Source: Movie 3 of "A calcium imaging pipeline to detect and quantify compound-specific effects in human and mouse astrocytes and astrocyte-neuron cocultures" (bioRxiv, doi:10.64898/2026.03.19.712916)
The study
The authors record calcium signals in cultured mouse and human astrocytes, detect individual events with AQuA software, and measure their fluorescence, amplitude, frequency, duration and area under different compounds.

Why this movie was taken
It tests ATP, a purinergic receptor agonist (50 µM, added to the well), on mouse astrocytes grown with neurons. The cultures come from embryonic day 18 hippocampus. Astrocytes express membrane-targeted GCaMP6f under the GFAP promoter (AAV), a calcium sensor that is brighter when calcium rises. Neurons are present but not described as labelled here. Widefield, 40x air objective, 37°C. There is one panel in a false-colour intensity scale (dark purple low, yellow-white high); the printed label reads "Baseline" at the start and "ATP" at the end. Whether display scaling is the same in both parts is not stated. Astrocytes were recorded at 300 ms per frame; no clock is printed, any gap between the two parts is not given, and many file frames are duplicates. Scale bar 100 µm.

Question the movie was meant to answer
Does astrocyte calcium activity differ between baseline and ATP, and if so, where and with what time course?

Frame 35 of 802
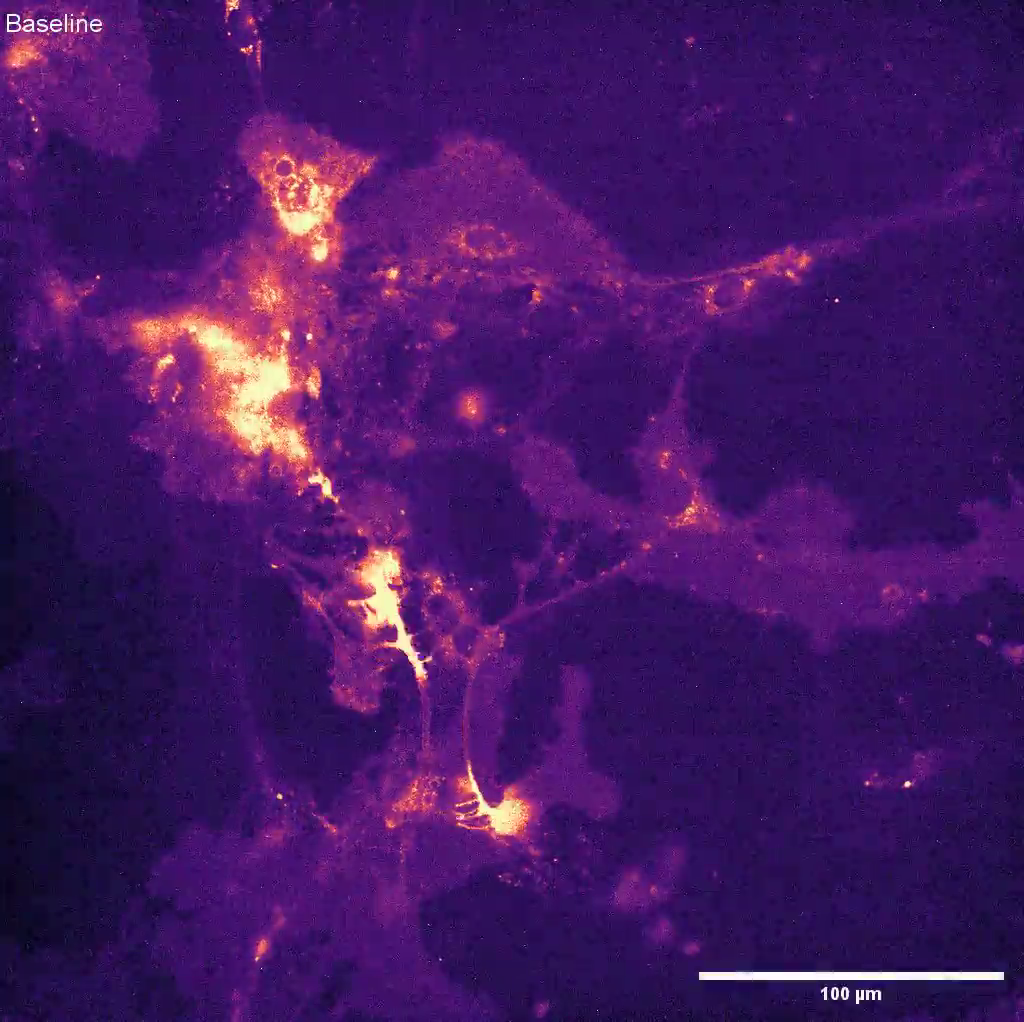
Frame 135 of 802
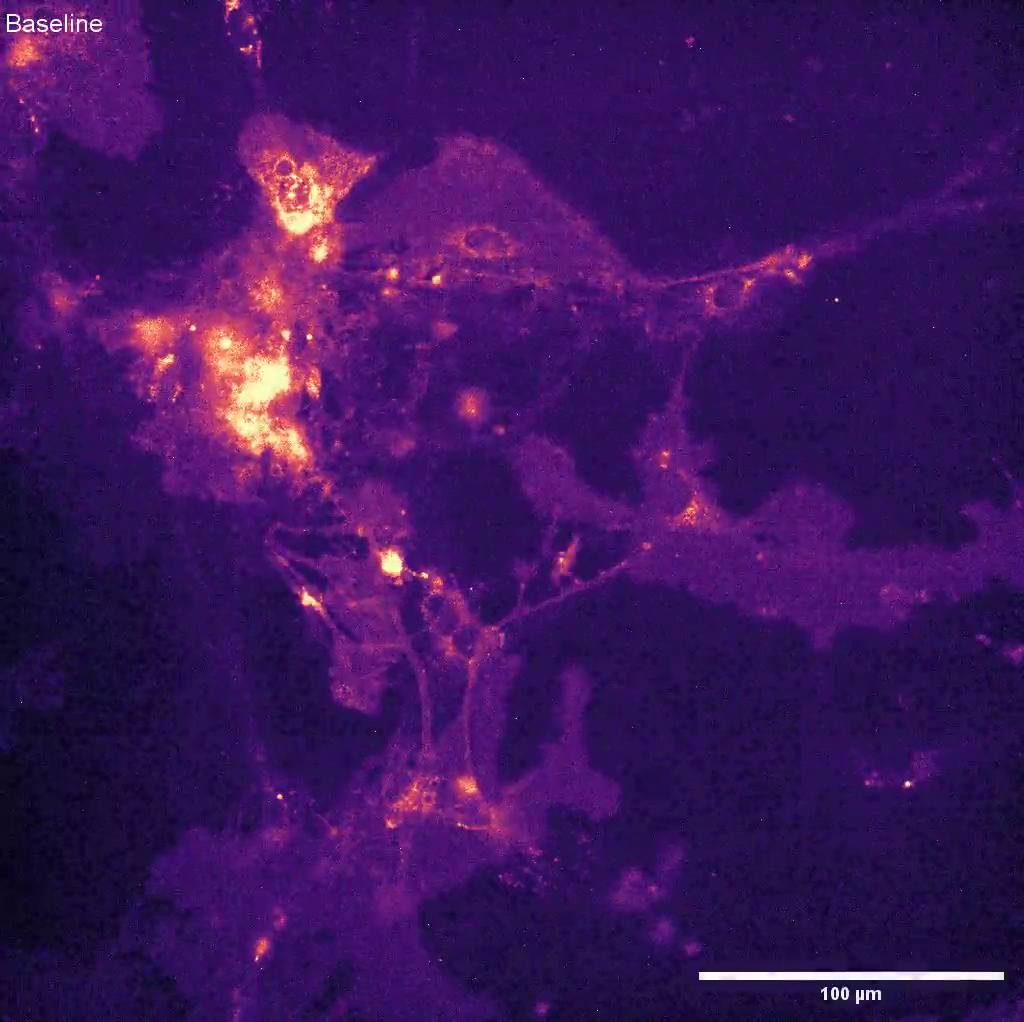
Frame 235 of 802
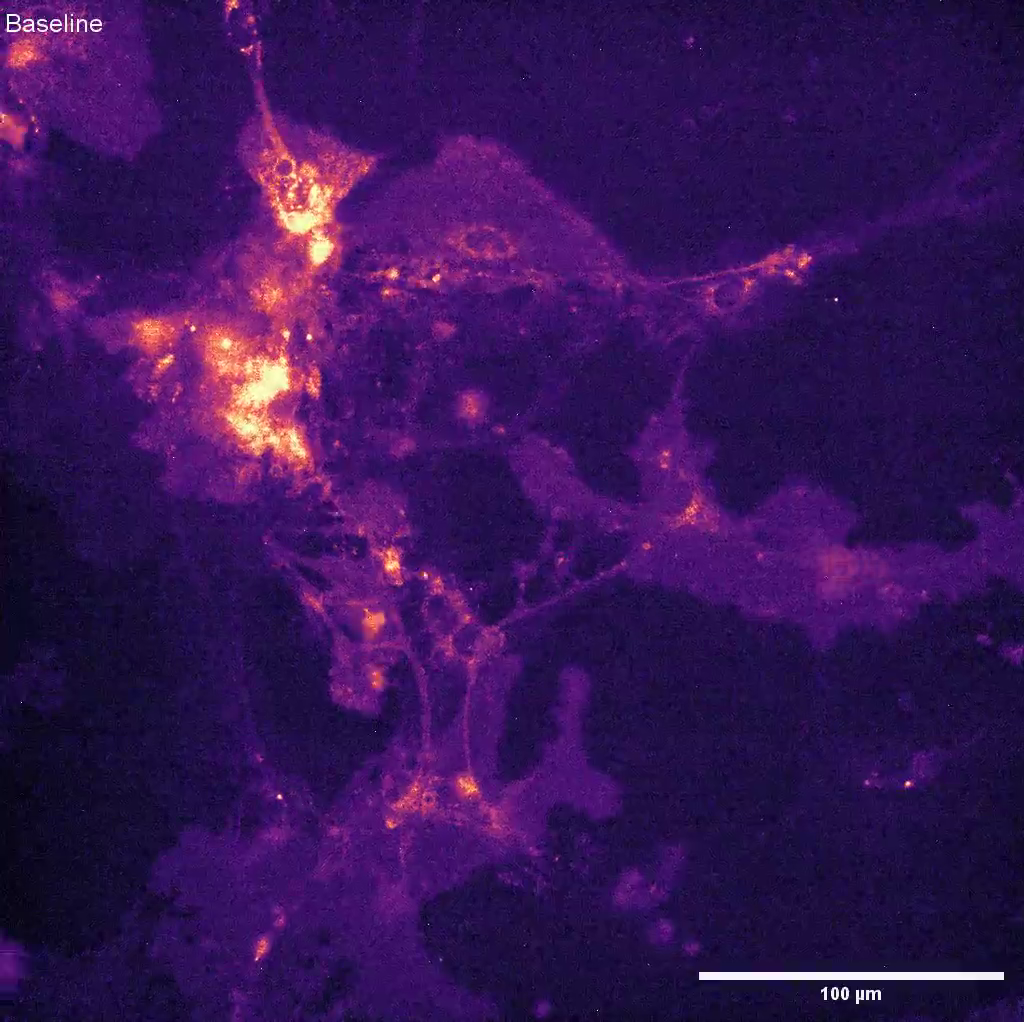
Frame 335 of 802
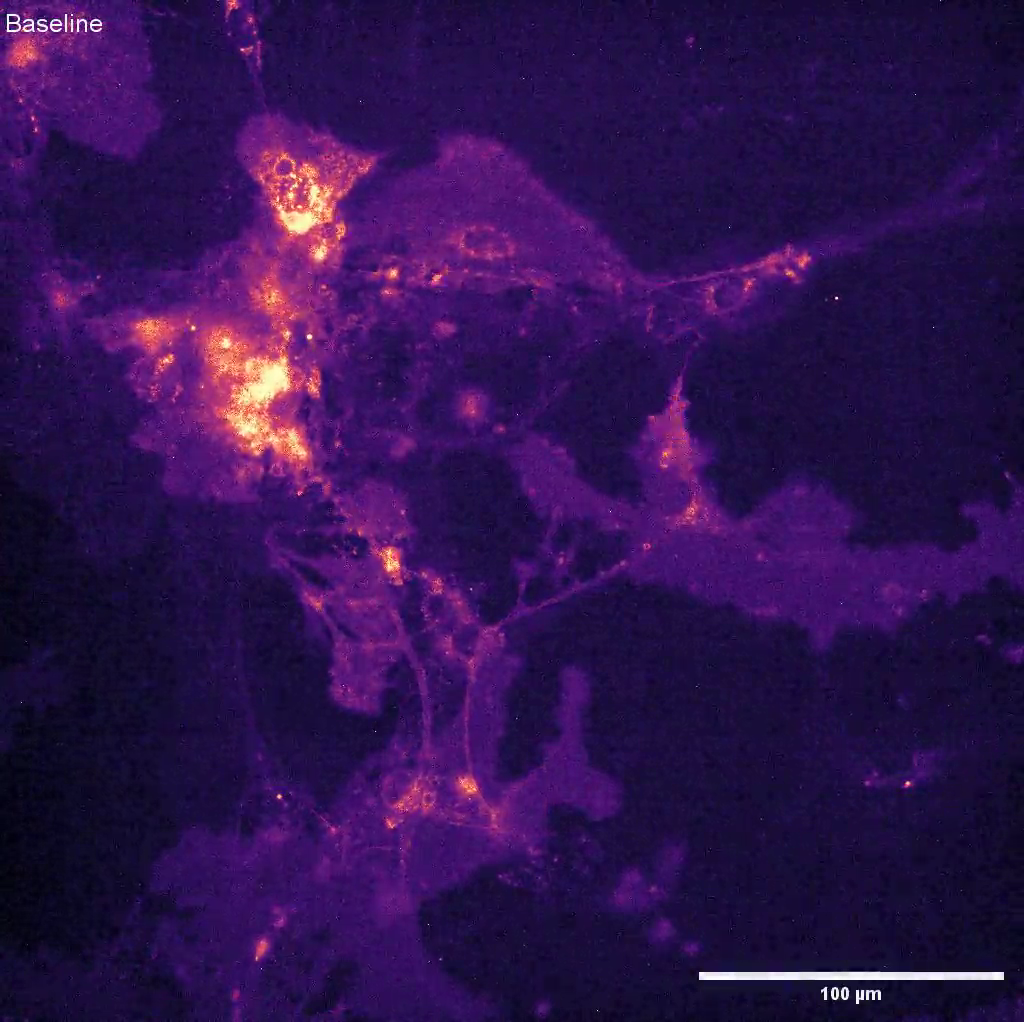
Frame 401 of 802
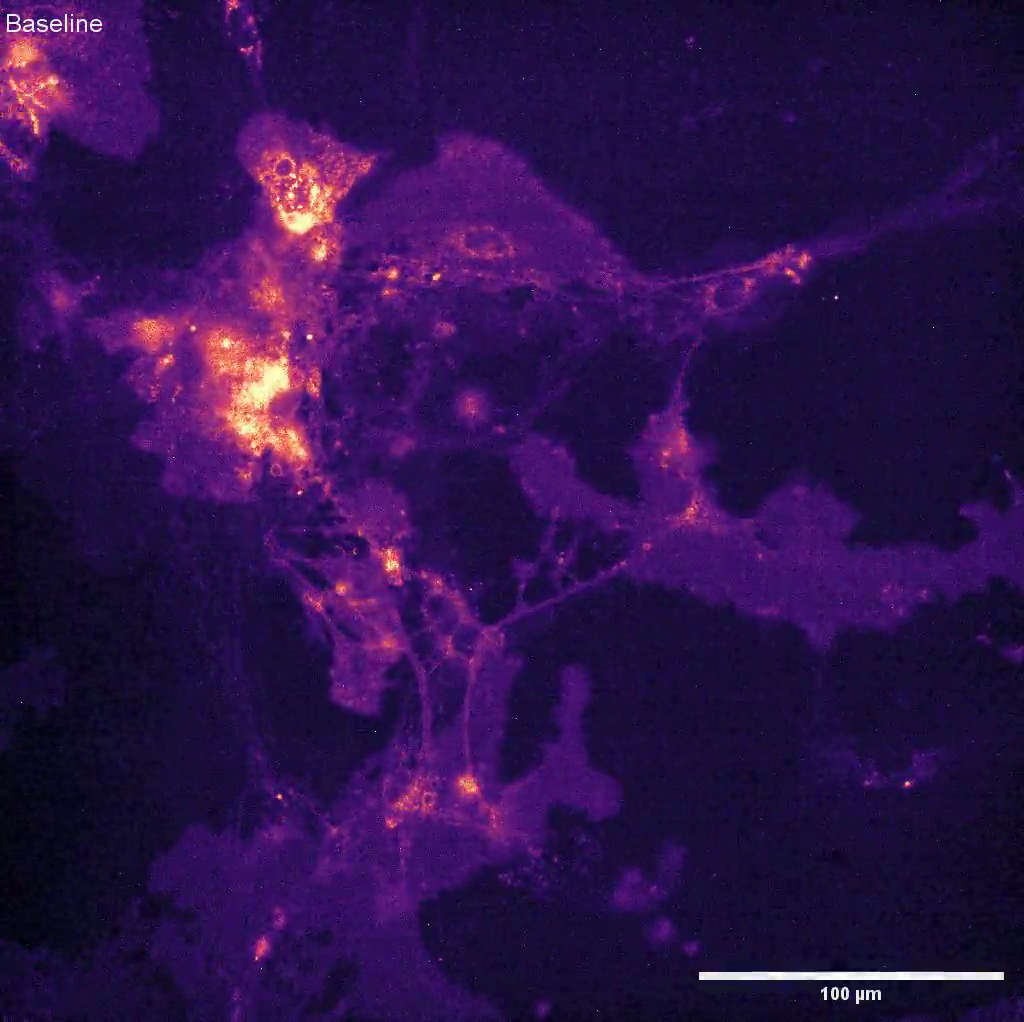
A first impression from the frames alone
A slow spontaneous pacemaker in the lower sheet falls silent after ATP for several of its own periods. Seen: this patch fires repeatedly at baseline, with related patches at 92, 183 and 275, and once more early in the ATP recording (411-412). My notes put the interval near 80 file frames. After it takes part in the ATP transient, no comparable sweep is seen to 801, about four expected cycles. Meanwhile the perinuclear part of the same sheet oscillates fast. Inference: ATP may move activity from thin lamella to cell centre, through local store depletion, receptor desensitisation or IP3-receptor inactivation. A net event count could hide opposite changes in two parts of one cell.

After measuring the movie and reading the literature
ATP silences calcium waves in flat astrocyte sheets
In two movies of mouse astrocytes, thin flat areas that fired large calcium waves before ATP (8 of 8 measured areas in one movie, 4 of 4 in the other) fired no more of them after the ATP response, up to the end of the recording; no control without ATP exists to prove that the drug is the cause.

No recording with vehicle, and no long recording without ATP, exists among these movies. That ATP itself causes the silence is therefore inferred, and so is any mechanism.

What is seen is clear. Before ATP, a thin sheet at the lower left fires a broad calcium wave at frames 17, 99, 181, 273 and 351, about every 82 file frames, or about 25 s if one file frame is 0.3 s. One more wave crosses it at 409-417, before the ATP response at about 430. After that response it is silent to the end, 4.5 mean intervals. A copy of its own wave at one tenth size would have been found in 98.5% of trials. The sheet stays visible and unsaturated.

Eight of eight measured areas that were active at baseline stop likewise, though two had fired too rarely to count for much. The one other mouse ATP movie, a single cell, agrees: 14 large events before, none after, and four of four lamella areas lose their large waves.

The limits matter. Dim blocks still keep 19% of their event rate, and two Movie 2 areas show bumps of 4-5 units late on. In human cells the result is mixed: three of five areas in Movie 5 have more events after ATP. The claim therefore covers large lamella waves in these two mouse movies only. Regular rhythm is shown for one sheet, by four intervals.

The first reader was right about the silence and that a count can hide it: at low threshold the overall rate is level while active tiles fall from 707 to 302. A shift of activity from edge to centre of one cell is not supported. Movie 2 falls silent without perinuclear oscillation, and the fluctuating soma in Movie 3 may be a different, overlapping cell. The fluctuation itself is not image motion.

Slow refilling of stores in the lamella is the likeliest cause, by inference from the paper's CPA data and from PMC9364045. Against it, a normal wave only 15 frames earlier did not weaken the ATP response visibly. Continued ATP, desensitisation, loss of an autocrine drive and fluid addition remain open.

The paper analyses 30 s after ATP; its Fig. 4E rasters thin out later, without comment in the passages read. PMC9364045 already reports that ATP from a lysed cell stops or weakens spontaneous oscillation. What is left as new is where the waves are lost, how nearly completely, and for how long. Vehicle addition, a store test in the silent period, and washout with longer recording would decide.

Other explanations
1. ATP still in the well: receptor desensitisation, or loss of an autocrine ATP drive. For: ATP is not washed out; P2Y1-dependent slow spontaneous transients are known in epileptic hippocampus (PMC6277884). Against: nothing here; untested. About 0.25.
2. IP3-receptor inactivation by raised calcium. For: Movie 2 remains raised near the nucleus, about 170-210 against 110 units, and somewhat raised in parts of the lamella; the Movie 3 sheet ends 4-5 units higher over background. Against: that sheet is nearly back by about 455 yet silent for 350 frames. About 0.1.
3. Fluid addition, dilution, temperature or light. For: no vehicle control; the pre-transient sweeps may precede pipetting; mild baseline decline. Against: abrupt stop with the transient in both mouse movies. About 0.15.
4. Display, saturation or focus. Rejected for the Movie 3 lower sheet by injection, brightness and sharp structure. Under 0.03.
5. Chance pause. Longest whole-sheet baseline gap is 92 frames, against about 350-370 silent; sub-patch gaps reach 168, and the lower tongue 270. Under 0.02 for all areas together.
6. Relocation from lamella to centre within one cell (first reader). Against: Movie 2 (1 cell) falls silent with no perinuclear oscillation; in Movie 3 the fluctuating soma has a sharp border with the sheet and may be another, overlapping cell. Cell identity cannot be settled without a membrane or nuclear label. About 0.1.

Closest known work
Nearest, opened: PMC9364045. In an astrocyte line, lysis of one cell releases ATP (apyrase blocks the response in most cells); neighbours show an ER transient, then spontaneous oscillations cease or shrink, 0.033 to 0.020 Hz; partial ER depletion is proposed. Same: ATP transient followed by suppression of spontaneous oscillation at a similar rhythm. Left as new: bath ATP on mouse astrocytes, loss of large waves located in thin lamella, near-complete for at least about 110 s, in two movies.
Opened: PMC6277884: slow spontaneous transients need P2Y1 in epileptic hippocampus; no ATP-induced silence in the passages read.
Not opened (search openings only): PMC3903030, PMC5601250, PMC5776331, PMC3199278: ATP-evoked signals.
Source paper: CPA lowers event frequency and area.

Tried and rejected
Rejected as explanations: saturation, defocus, continuing sweeps above 10% size; image motion for the perinuclear fluctuation. Rejected readings: the 409-417 sweep as post-ATP; the interval across the splice; relocation within one cell; extension to human cells (mixed; Movie 6 also seems to have edge effects); Movies 1 and 4 as undrugged controls. Against my reading and kept: 19% residual rate in dim blocks, 4-5-unit late bumps in Movie 2, unchanged low-threshold counts, more events in 3 of 5 Movie 5 areas, mild baseline decline. Not run: injection control in Movie 2; brightness-scaled threshold.

